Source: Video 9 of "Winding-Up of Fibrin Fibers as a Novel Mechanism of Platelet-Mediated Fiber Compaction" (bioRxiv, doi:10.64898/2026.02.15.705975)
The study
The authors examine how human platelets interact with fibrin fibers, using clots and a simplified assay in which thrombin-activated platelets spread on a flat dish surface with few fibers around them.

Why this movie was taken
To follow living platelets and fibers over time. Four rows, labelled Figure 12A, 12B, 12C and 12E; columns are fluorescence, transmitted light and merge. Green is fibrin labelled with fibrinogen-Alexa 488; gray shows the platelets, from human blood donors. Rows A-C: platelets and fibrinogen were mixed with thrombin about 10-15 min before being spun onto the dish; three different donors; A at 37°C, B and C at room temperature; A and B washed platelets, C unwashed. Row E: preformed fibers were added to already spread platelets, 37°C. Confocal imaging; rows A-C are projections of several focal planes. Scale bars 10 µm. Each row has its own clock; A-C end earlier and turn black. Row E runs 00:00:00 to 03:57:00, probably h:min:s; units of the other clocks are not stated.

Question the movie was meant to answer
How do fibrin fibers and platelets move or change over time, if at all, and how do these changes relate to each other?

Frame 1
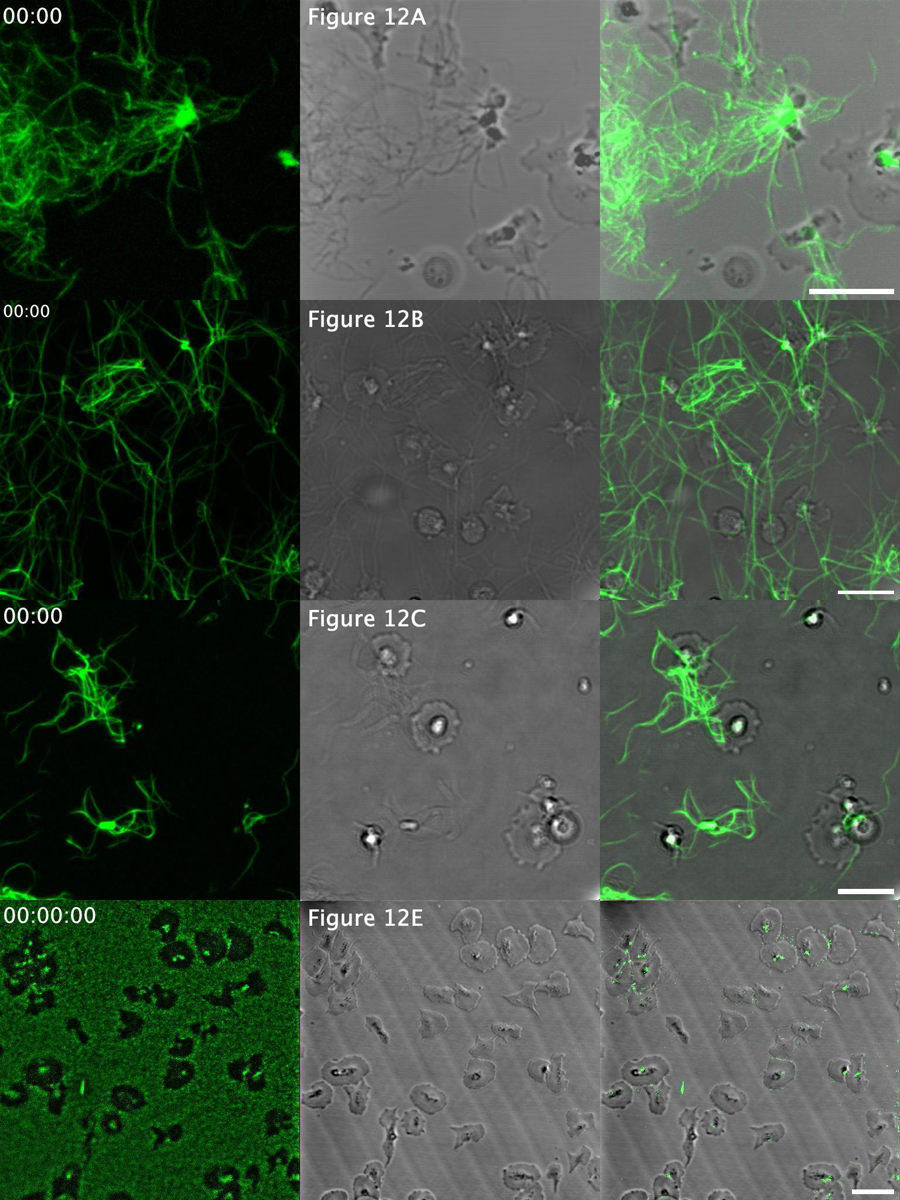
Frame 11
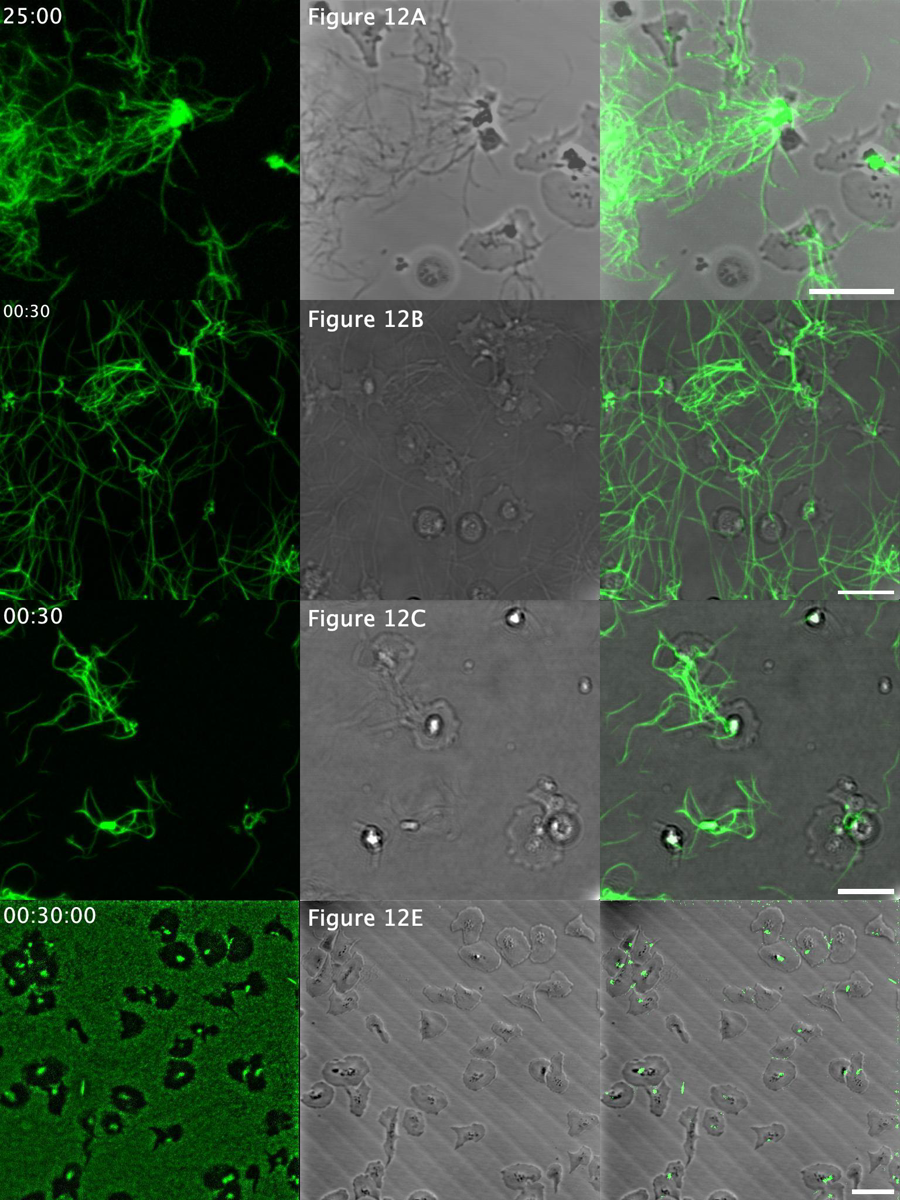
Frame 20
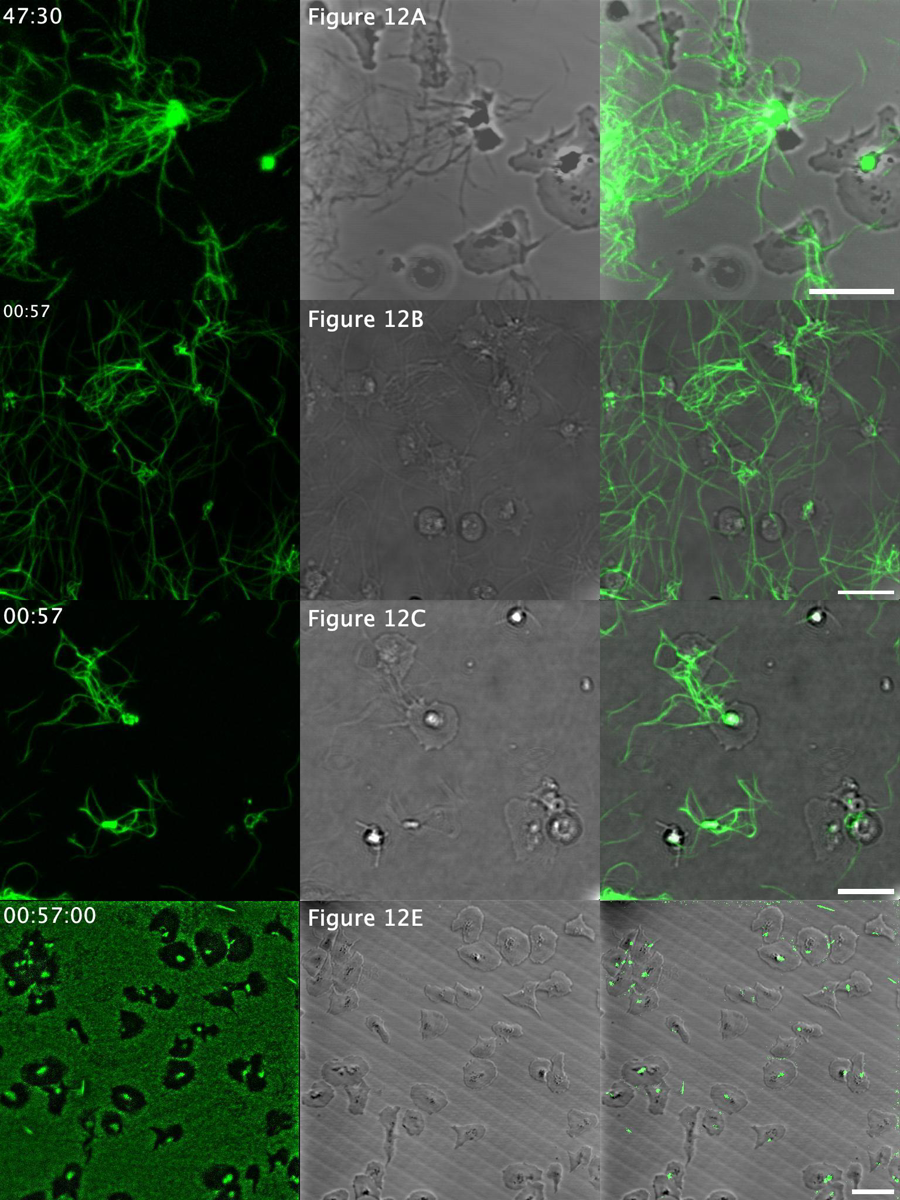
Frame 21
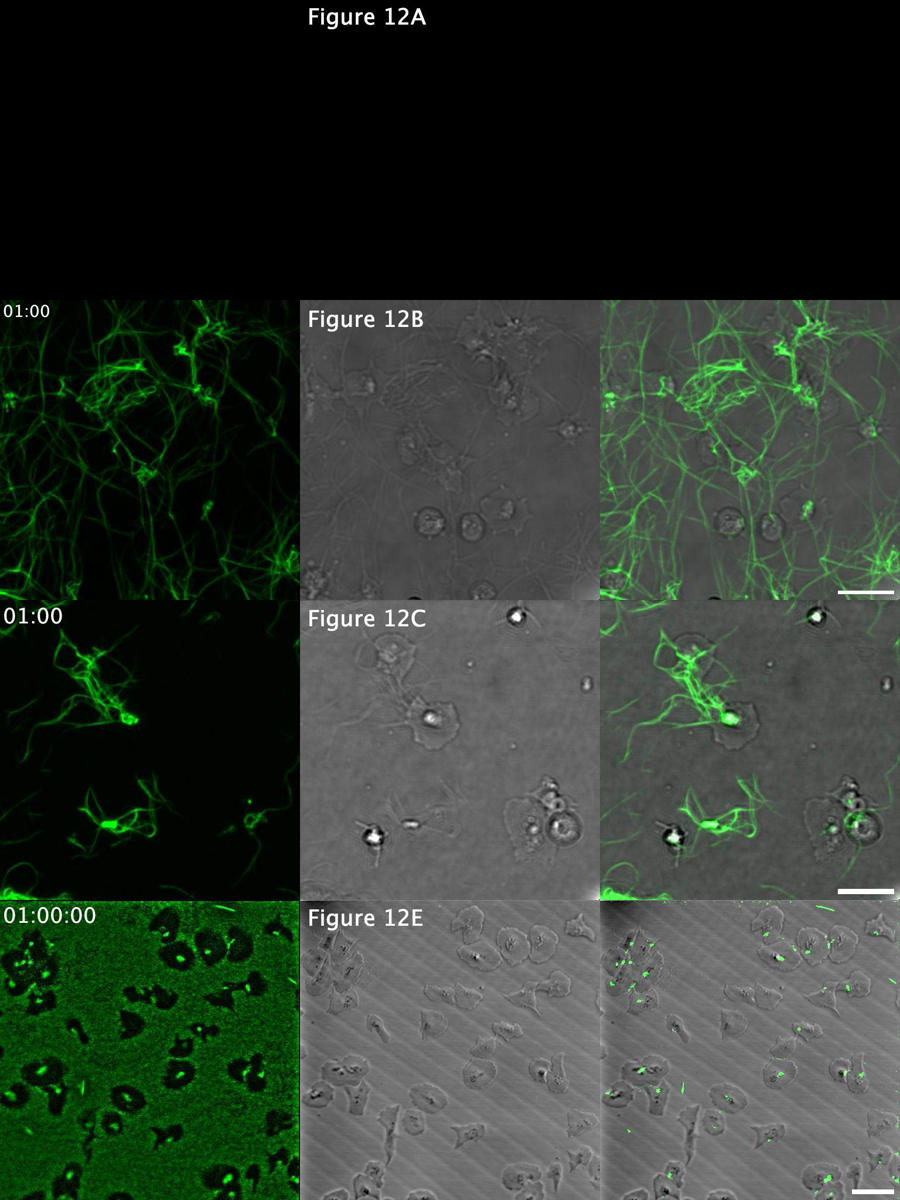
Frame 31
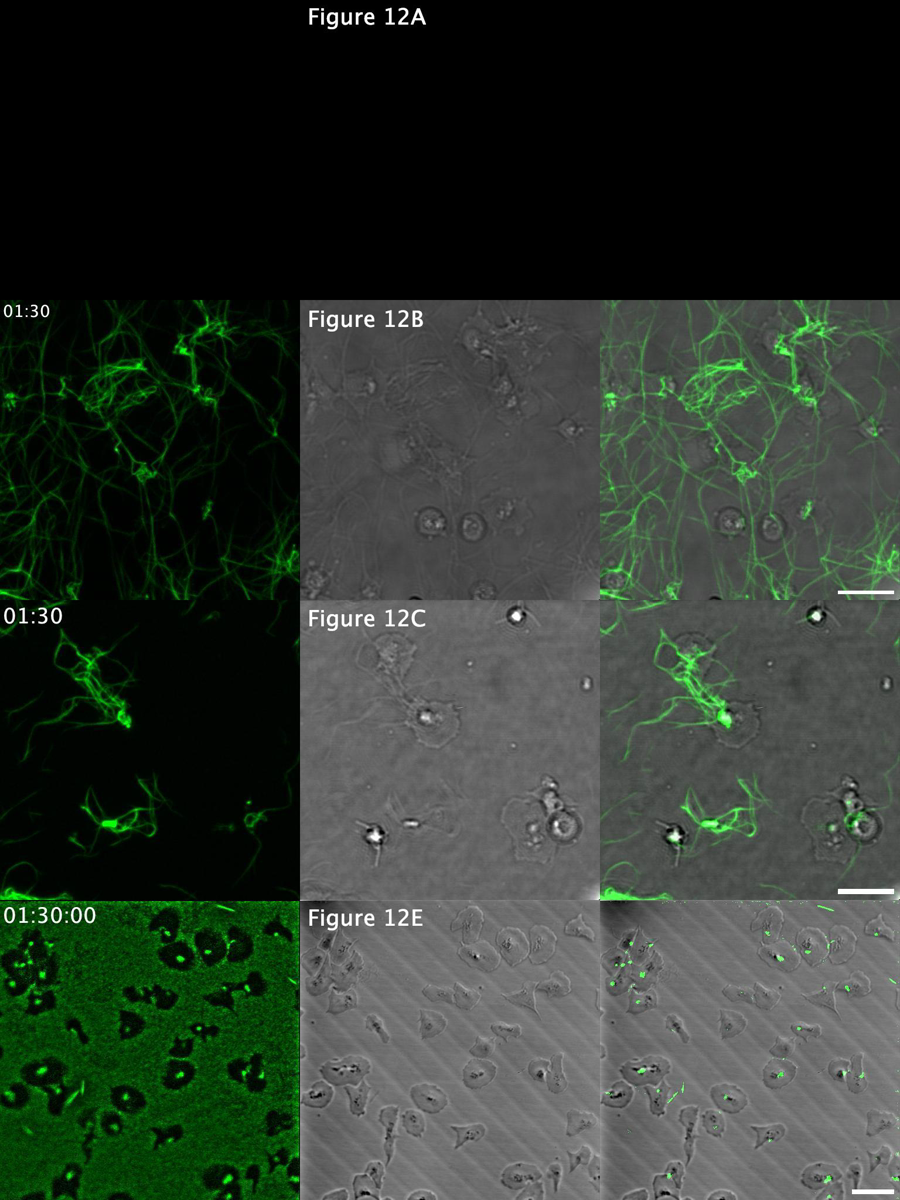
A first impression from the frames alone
Gathered fibrin keeps rotating over a stationary platelet for about four hours without slowing. Seen: the elongated deposit turns counterclockwise as imaged by more than three turns in total. It turns about 155-210° per half hour from about 01:36 to 03:36, and about another 160° in the last 21 min. The cell footprint stays put and dish-bound fibers keep their angle. Known: platelets pull fibrin inward by actomyosin. Simple radial pulling or passive adhesion would not give net rotation for hours. Inference: a circulating or chiral actomyosin system under or around the platelet centre acts as a rotary drive and could wind and twist fibrin after spreading has ended.

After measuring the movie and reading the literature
One fibrin clump spins on a still platelet
On 1 of 18 spread platelets measured, a small fibrin clump turned counterclockwise about 3.2 times in four hours, stopping for about an hour on the way; the paper already reports such rotation, and its cause was not tested.

What drives the rotation is untested: no cytoskeleton was imaged live and nothing was inhibited while fibrin turned. Sustained turning is seen in 1 of 18 deposits I measured.

Spread platelets in row 12E carry a small fibrin mass over their centre. On one platelet, at (247, 87), the long axis of the mass turns counterclockwise by +1163° in four hours, with 84% of 3-min steps in one direction. It exceeds one full turn in 18 of 18 analysis settings, and its drift statistic is 5.4 against at most 1.7 for the other 17. The lowest setting gives 449° and a cruder tracker 738°, same direction. The platelet footprint stays put and dish-bound rods hold their angle to about 1° in the later part. Elongated masses on other platelets hardly move, so a global flow or stage rotation is unlikely.

The first reader's rate is right, but steady turning for four hours is not. The mass turns at about 6°/min for 45 min, nearly stops for an hour, then resumes. The second platelet rocks, reverses by up to 172° and has many ambiguous steps. Some deposits turn clockwise.

The best inference is that fibrin bound to integrins rides on a slow, handed actomyosin swirl. Fixed platelets show a central actin ring with fibrin, and myosin close to it. In Caco-2 cells an actomyosin ring turns the nucleus and dorsal beads for hours, and debris on it moves at a similar speed. Against this, most deposits do not turn steadily, this one pauses, and the direction bias (15 v 4, p = 0.019) is the authors' visual score from one donor, which my tracking is too sparse to confirm. Blebbistatin was measured only on endpoint accumulation. Dragging by irregular membrane waves remains possible.

The finding is in the source paper. Text and Fig. 12E report rotating masses, count directions in 35 platelets, mark this one, mention stalling and propose swirling; Fig. 13 draws it. What remains is kinetics for one deposit: about one turn per hour when moving, a one-hour pause, and no gain in brightness while turning. The winding simulation runs in about a millisecond, millions of times faster than this motion. The other movies opened cannot test rotation. Faster imaging with myosin or actin inhibited during rotation would.

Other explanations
1. Irregular edge waves or body protrusions of thrombin-stimulated platelets (PMC5500533) dragging the clump: about 20% for l; waves there change direction sporadically, which fits h and d better. Untested here.
2. Random tumbling of a loosely held clump: about 12% for l (drift statistic 5.4 after autocorrelation, chosen as best of 18). Not excluded for the others, all with |statistic| <=1.7.
3. Aliasing or angle unwrapping: about 5% for l (4 steps of 45-67°; lowest setting 449°; polar tracker 738°). Serious for m, o, i, k, h, d.
4. Bath flow or stage rotation: about 3%; neighbours and rods stay fixed. Local flow at one platelet is not excluded.

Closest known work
Nearest: the source preprint 10.64898/2026.02.15.705975 (opened): same movie, rotation, direction counts, stalling and mechanism. Left as new: only the angular numbers for one deposit.
PMC12387757 (opened): Caco-2 nucleus and dorsal beads rotate for hours, myosin II dependent, clockwise from the dorsal side (the same sense as counterclockwise from below, if this image is not mirrored). Nucleated cell, no fibrin.
PMC5500533 (opened): thrombin-stimulated spread platelets show edge waves and moving protrusions, sensitive to actin and dynein inhibitors; no rotating fibrin in the passages read.
PMC5668372 (opened): platelets pull, kink and coil fibrin by filopodia; my word search found no platelet-driven rotation.
PMC6432717 (abstract only): chiral actin swirling in confined fibroblasts.

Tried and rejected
Suspected that 30-min snapshots aliased a static rod into half turns: rejected for l by 3-min tracking in all 18 settings. Centroid orbit angle: unreliable at about 1 px radius. Polar correlation: same sign, lower total (738°), not used for totals but reported. Net angle of o, k, q, r, s: sign or size depends on settings, not used. The authors mark c (177,174) counterclockwise; my trace is clockwise, median -209°, all in the last hour or so, beyond -180° in only 10 of 18 settings and with drift statistic -1.1; no error claimed. Population-wide rotation by my tracking: rejected, 1 of 18.

